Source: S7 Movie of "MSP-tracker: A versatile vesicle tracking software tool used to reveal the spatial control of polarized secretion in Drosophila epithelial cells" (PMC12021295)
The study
The authors follow secreted proteins in the epithelial follicle cells of living Drosophila egg chambers and track the vesicles with their own software. In the RUSH method, a tagged cargo is held in the endoplasmic reticulum by a streptavidin hook until biotin releases it in a synchronous wave.

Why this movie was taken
To compare a released basement membrane protein, Nidogen (SBP-SNAP-Nidogen, labelled with SNAP-SiR, magenta), with the small GTPase Rab10 (UAS-Rab10-YFP, green). All sections are through the base of follicle cells in stage 8 egg chambers. The movie has five consecutive parts, with title cards. Part 1: Leica SP8, 1 image per minute, time since biotin addition. Parts 2-4: fast Airyscan imaging, 1.59 frames per second: both channels, with coloured arrowheads added by the authors at example vesicles; then Rab10 only; then Nidogen only. Part 5: Rab10-YFP in cells without the Nidogen construct, 1.56 frames per second (the greyscale final frame, stamped 62 sec, is presumably this part). No scale is given for the movie.

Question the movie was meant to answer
How do the Nidogen and Rab10 signals relate in place and time, and how do the vesicles move, with and without the Nidogen construct?

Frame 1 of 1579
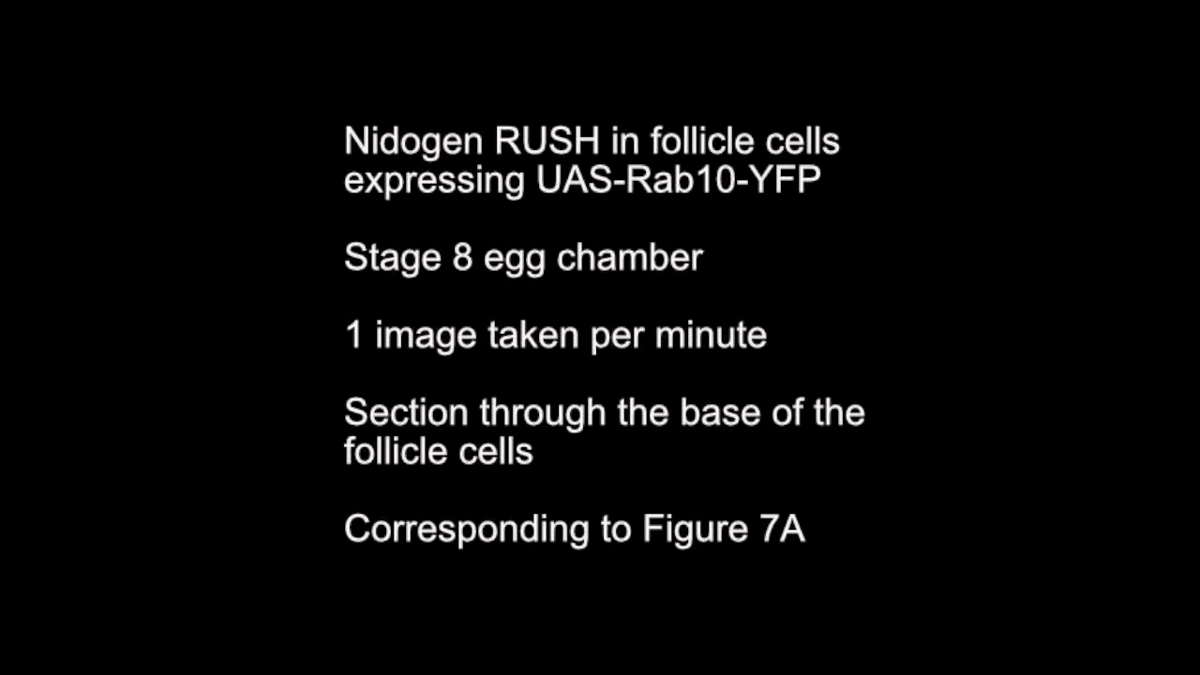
The follicle cells form a single-layered epithelium around the Drosophila germline, with their apical side toward the oocyte and nurse cells and their basal side resting on a basement membrane that they secrete themselves. Nidogen is one of its components: it is made in the endoplasmic reticulum, passes through the Golgi, and must then leave basolaterally rather than apically. Earlier work in this epithelium defines two competing exits for basement membrane proteins: Rab10, a small GTPase that recruits effectors when GTP-bound, guides them to the lateral edges near the cell base, and Rab8 to the basal surface itself (PMC10939200).

Here the streptavidin hook should hold SBP-SNAP-Nidogen in the ER until biotin frees it, so a single wave of cargo can be timed against Rab10-YFP. A section through the cell base is where Nidogen carriers would arrive, and where Rab10 could mark them before they fuse. One image per minute can time that arrival but will probably miss most individual vesicle runs, which the later fast parts should catch. UAS-driven Rab10 is likely above its normal level, which could enlarge or add to its compartments.

Only the title card is showing, so no cell, cargo or Rab10 state can be read yet.

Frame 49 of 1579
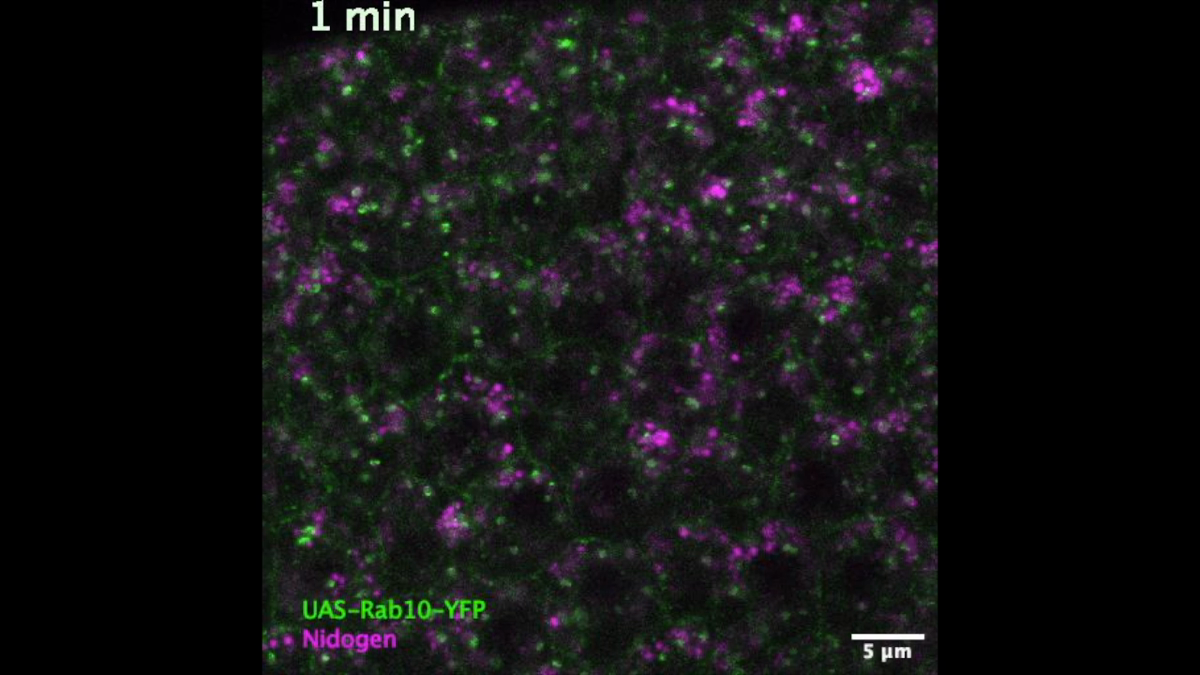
One minute after biotin, most visible Nidogen is already in puncta, many grouped in clusters about 2 µm across, over only a faint haze. Cargo still hooked in the ER should look more diffuse or reticular, and a minute is short for the released wave to build such clusters. In the same study's movies with a cis-Golgi marker, similar clusters at this time mostly lie outside the Golgi. They are therefore probably Nidogen that escaped the hook earlier and collected in post-Golgi or degradative compartments, rather than the wave itself.

Rab10 is on small dots and some rings of roughly half a micron or more, as expected for a GTPase on a vesicle's surface membrane. It also traces faint lines, probably cell edges. The brightest Nidogen mostly lacks Rab10, yet the two are not independent: over half of the Rab10 dots already have some weak Nidogen on or beside them, several times more than chance would give. Rab10 compartments therefore exist, close to the Nidogen already in the cell, before the released wave could plausibly have filled them.

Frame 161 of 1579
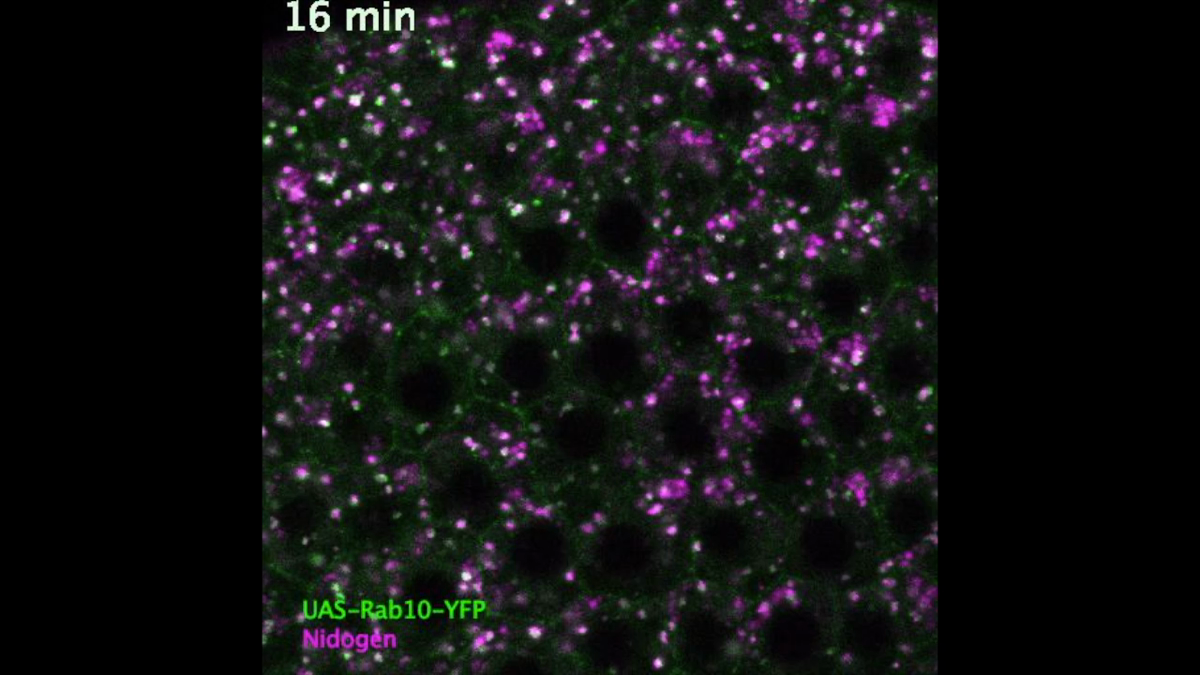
Released Nidogen is now filling Rab10 compartments that already existed. Up to about 8 min Rab10 dots carry only weak Nidogen. Dots strongly positive for both appear in part of the epithelium by 9 min, spread through 11 and 13 min, and are common nearly everywhere by 16 min. Individual Rab10 dots that can be followed from 6 to 16 min gain about three times as much Nidogen while their Rab10 rises only by about a third, so the cargo enters standing compartments rather than each dot being a new carrier.

The delay of about 10 min fits ER exit and Golgi transit: in the same study's movies with Golgi markers, Nidogen fills the Golgi most strongly at about 14-16 min. The double-positive dots are therefore probably at or next to the trans-Golgi, where fixed-tissue work also places large Rab10 vesicles (PMC10939200). The older Nidogen clusters mostly hold their positions and stay poor in Rab10, so they look like a separate pool and not the source of the wave, though they may receive or lose some cargo.

Round areas excluding both markers, probably nuclei, become clearer, so the section has likely drifted apically; that could alter dot counts but not easily create this overlap.

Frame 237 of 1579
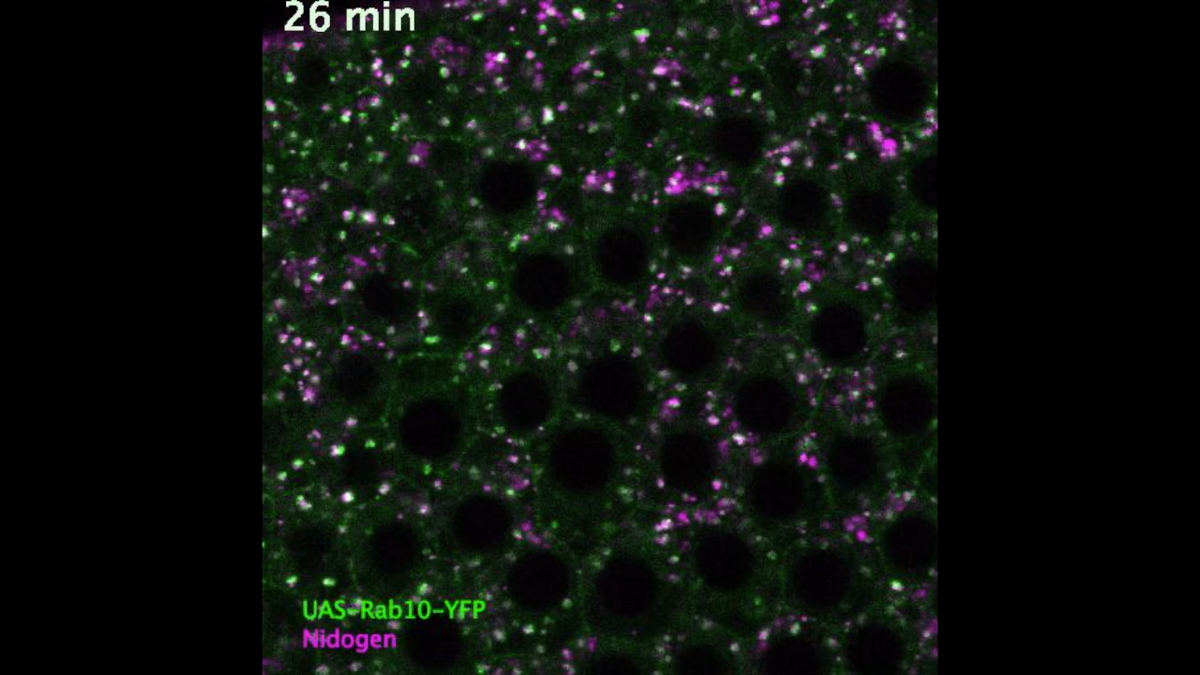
The wave of Nidogen is now past its peak in this section. The Nidogen held in puncta is highest at about 16-18 min and has fallen by more than a third by 26 min. The puncta fade rather than disappear: their number barely changes, and so does the share of Rab10 dots with detectable Nidogen, which stays near six in seven. Rab10 itself does not fade; its dots become slightly more numerous and brighter. The balance on shared dots therefore tips from Nidogen toward Rab10 while both remain present, as expected if cargo flows on through Rab10 compartments toward the basal side, although no fusion or deposition is visible here.

Several Nidogen clusters shrink and fragment in place, but a few remain bright and poor in Rab10, so this separate pool is cleared more slowly or holds stored protein. Nuclei widen and multiply, so continued apical drift accounts for part of the change. SiR bleaching could also tilt the balance toward Rab10, though the persistently bright clusters argue against uniform bleaching alone.

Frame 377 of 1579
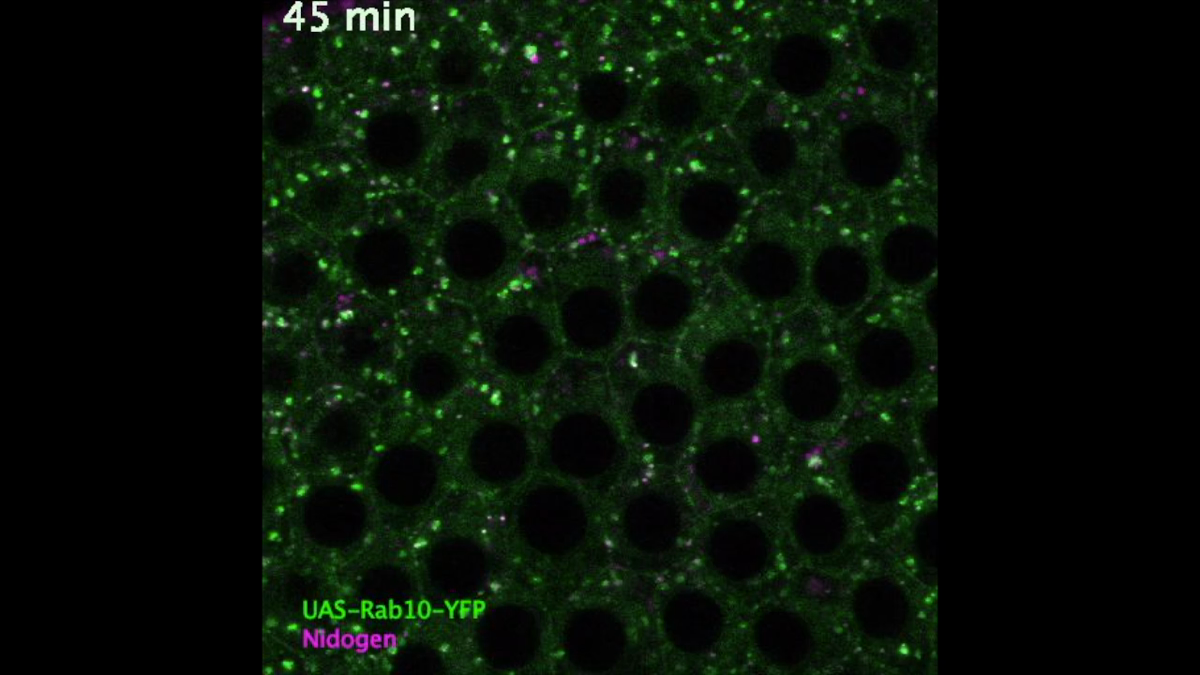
The follicle cells are clearing the released Nidogen while keeping their Rab10 compartments. By 45 min the Nidogen held in puncta is only about an eighth of its peak, whereas Rab10 puncta have lost only a modest share. Mixed dots still dominate at 29-32 min; by 39 min Rab10-rich dots prevail, and by 45 min more than a third of Rab10 dots have no detectable Nidogen. The Nidogen puncta that remain mostly sit on Rab10 dots, with a few small, weak clusters beside them. Rab10 compartments thus outlast the cargo wave. They may carry other basement membrane proteins, or Rab10 may cycle onto new carriers; still images a minute apart cannot tell which.

One of the brightest clusters, beside a nucleus, shrinks to a compact spot by 35 min and is nearly gone by 39 min, so this pool was cleared slowly rather than stored for good; whether by secretion or degradation is not shown.

Nuclei and cell outlines grow clearer, so apical drift still removes puncta, but it would not selectively spare Rab10. Secretion is the likeliest cause, since in the same study's cross-sections Nidogen lines the basal surface by 20-30 min; SiR bleaching may contribute, and deposition itself is not seen here.

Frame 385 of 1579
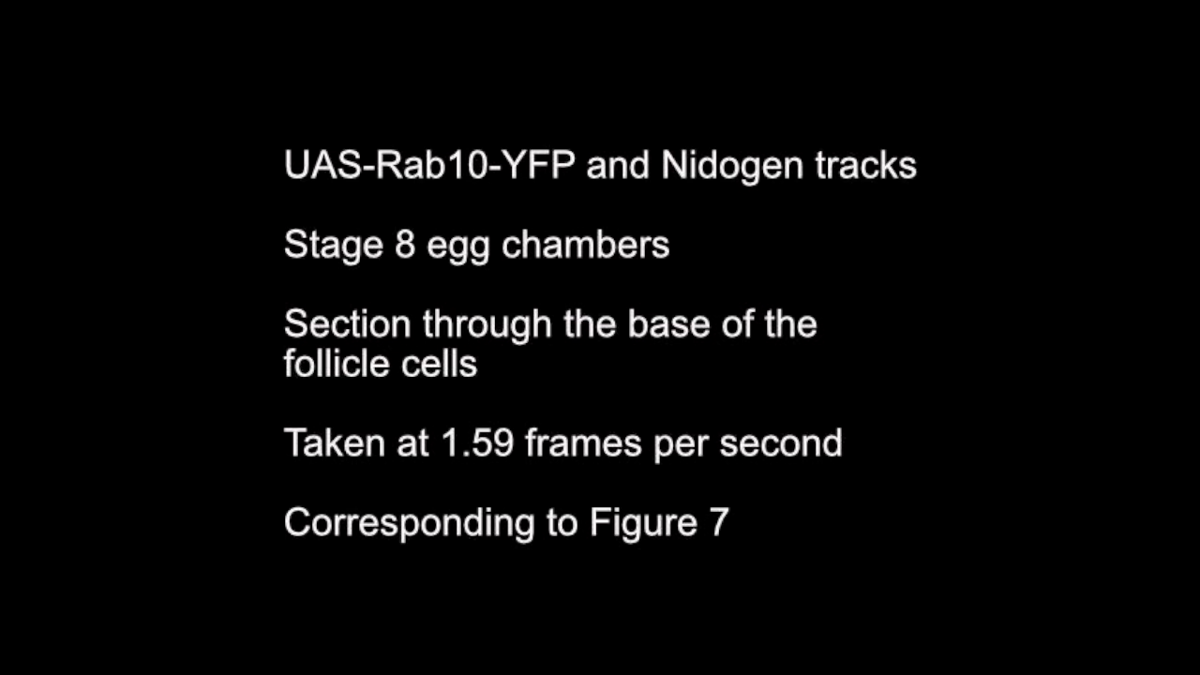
The follicle cells show no new change here: the 45 min image is simply held, with Rab10 dots outnumbering the remaining Nidogen, and then the card for the fast two-channel part appears. The slow series therefore ends with much of the Nidogen gone from this section and the Rab10 compartments still present.

At 1.59 frames per second, about 0.6 s apart, a carrier pulled by a motor at the roughly 1 µm/s typical of microtubule transport would move about half a micron between images, so it can be followed. Other work in this epithelium has kinesins carrying Rab10-positive basement membrane cargo along microtubules toward the basal side. If Rab10 sits on the Nidogen carriers themselves, both signals should run, pause and turn together. If they merely overlapped in the slow images, they should separate. The card gives no time after biotin, so the stage of the Nidogen wave is unknown.

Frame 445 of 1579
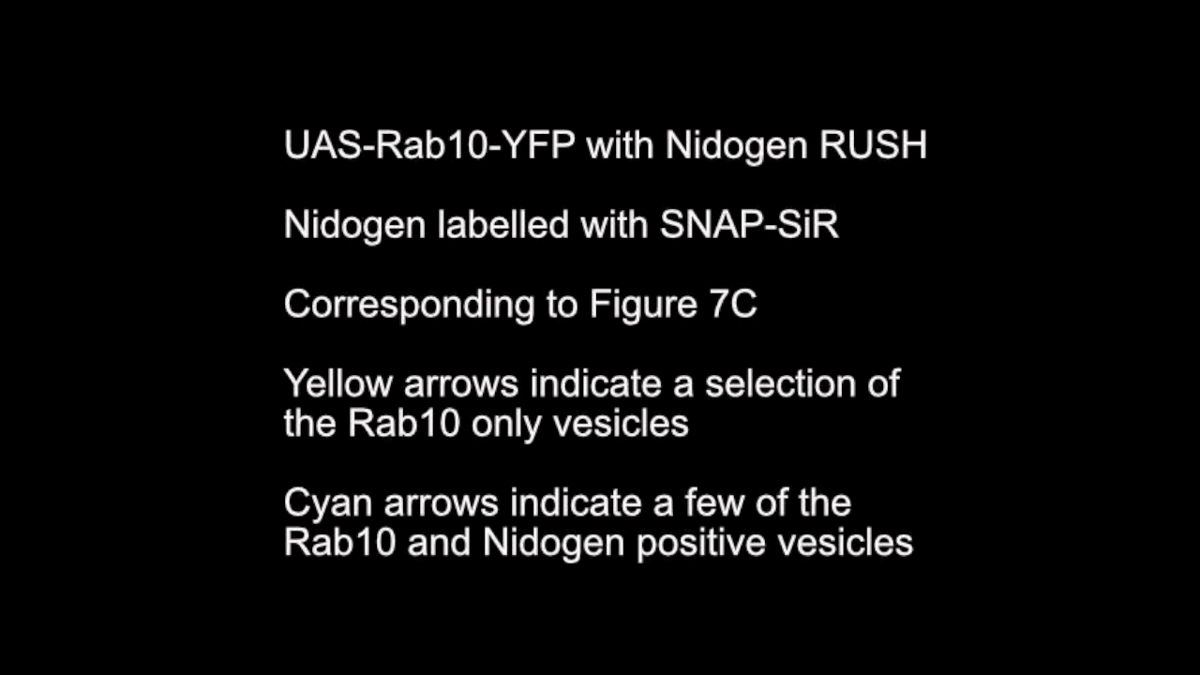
No follicle cell is in view yet; a second card only sorts the coming vesicles into two kinds, those with Rab10 alone and those with both Rab10 and Nidogen. The authors thus report that Rab10 membranes without detectable Nidogen exist here too, in line with the Rab10-rich dots late in the slow series.

Rab10-only vesicles could carry other basement membrane proteins such as Collagen IV, Laminin or Perlecan, untagged Nidogen, or too little tagged Nidogen to detect; they could also have already given up their cargo. If they run at similar speeds and along similar paths to the double-positive ones, both kinds probably use the same motors and tracks, and Nidogen would be a passenger rather than what sets them moving. If only the loaded ones run, cargo or carrier maturation may matter. The arrows mark chosen examples, so they cannot give the proportion of each kind.

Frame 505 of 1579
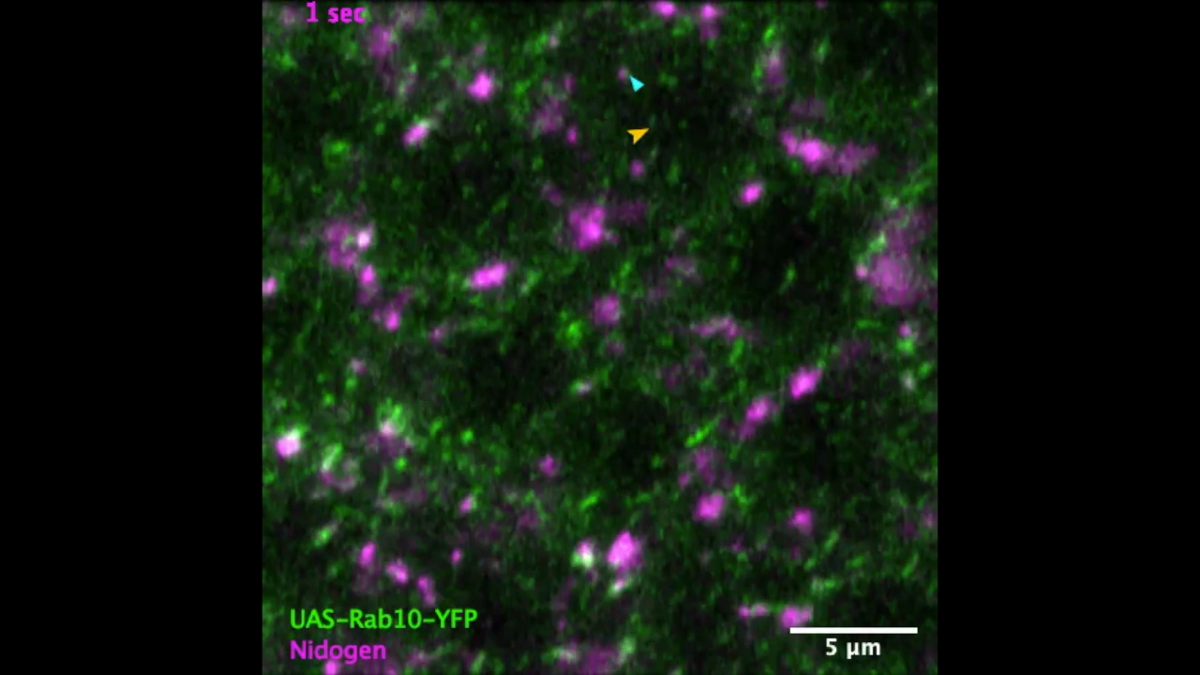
The follicle cells still hold much Nidogen in compact stations, alongside many finer Rab10 membranes with little or no Nidogen. Nidogen fills puncta and short bars, mostly 0.5-1.2 µm across. The brightest Rab10 lies elsewhere, but many stations also carry Rab10 or mixed signal over part of their area or along one edge, and others have none. That fits Rab10 acting where cargo leaves some of them, though neighbouring compartments could look the same. No Golgi marker is shown, so the stations could be Golgi units, the older Rab10-poor clusters of the slow series, or both. So much Nidogen suggests the wave is not yet spent, but this clock does not count from biotin.

Rab10 also marks many short streaks, up to about 1 µm long, many sharing a similar slant. They could be tubules, or vesicles smeared by moving during the scan. Fixed-tissue work finds planar-polarised Rab10 tubules with basement membrane proteins just above the base of these cells (PMC10939200), which could set that shared direction. The marked double-positive example is small and dim beside the stations, as a carrier holding little cargo would be. One image cannot yet show whether either kind runs.

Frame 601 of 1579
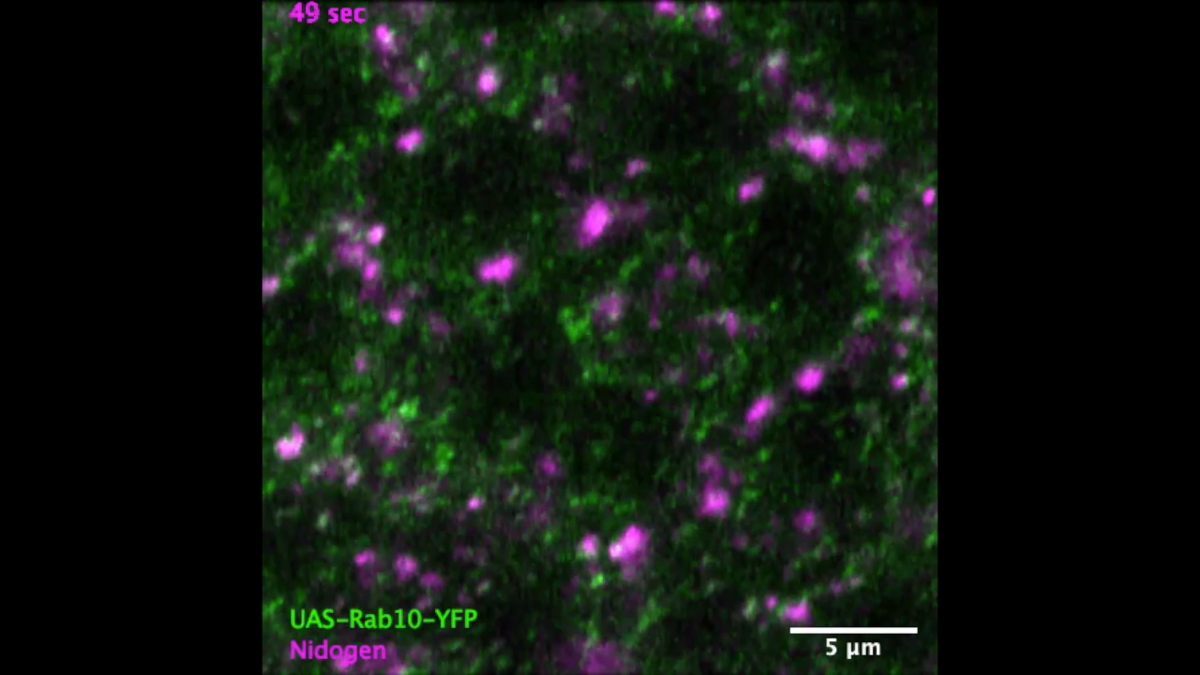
The follicle cells now show two kinetic populations: Nidogen stations that stay put, and small carriers that run between them, with and without Nidogen. The clock advances one count per image, so at the stated 1.59 images per second this part lasts about 31 s, not 49. The marked Rab10-only vesicles run about 3-4 µm in 4-5 s, roughly 0.6-1 µm/s, as expected for motor-driven transport along microtubules.

The marked double-positive vesicles also run. Three cover about 4 µm each, two over about 15 s with pauses and slow stretches, one in under 7 s (0.6 µm/s). In that last run Nidogen and Rab10 move together and bend toward a stationary Nidogen spot, which the carrier reaches. The shared path supports Rab10 sitting on the cargo carrier itself rather than merely overlapping it. Because both kinds run at broadly similar speeds, Nidogen looks like a passenger rather than what sets carriers moving, though these are a few chosen examples and one slow track dims midway, so its identity is less sure.

Rab10 streaks turn over faster than the stations, but only partly: about half of their pattern survives 15 s. Rab10 grows fainter while the simultaneous Nidogen stays equally bright, which points to YFP bleaching rather than focal drift.

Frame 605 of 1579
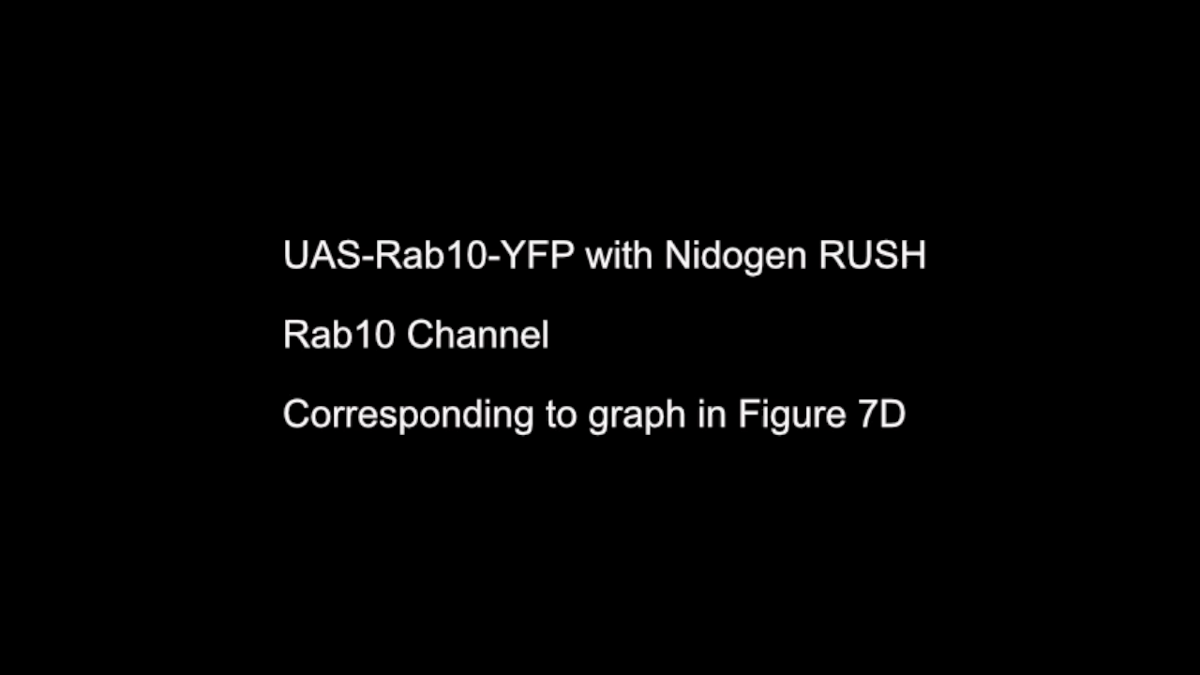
The follicle cells show nothing new: the two-channel series has ended with the Nidogen stations still in place, and a card introduces Rab10 alone in cells that also carry the Nidogen construct.

Rab10 on its own reports Rab10-bearing carriers, loaded with Nidogen or not, but not carriers that use another route such as Rab8. A Rab stays on a membrane only while it is active and returns to the cytosol when it is switched off. A Rab10 signal that vanishes could therefore mean fusion, loss of Rab10 or departure from the section. If these membranes run along shared, roughly straight paths, that would support the guess that aligned tracks set the slant of the streaks; random jitter would weaken it.

The card links this part to a graph, probably of tracked vesicle movement, but does not say what was measured. The fair comparison will be with the final part, where the same Rab10 reporter is imaged without the Nidogen construct, to test whether extra cargo alters carrier movement.

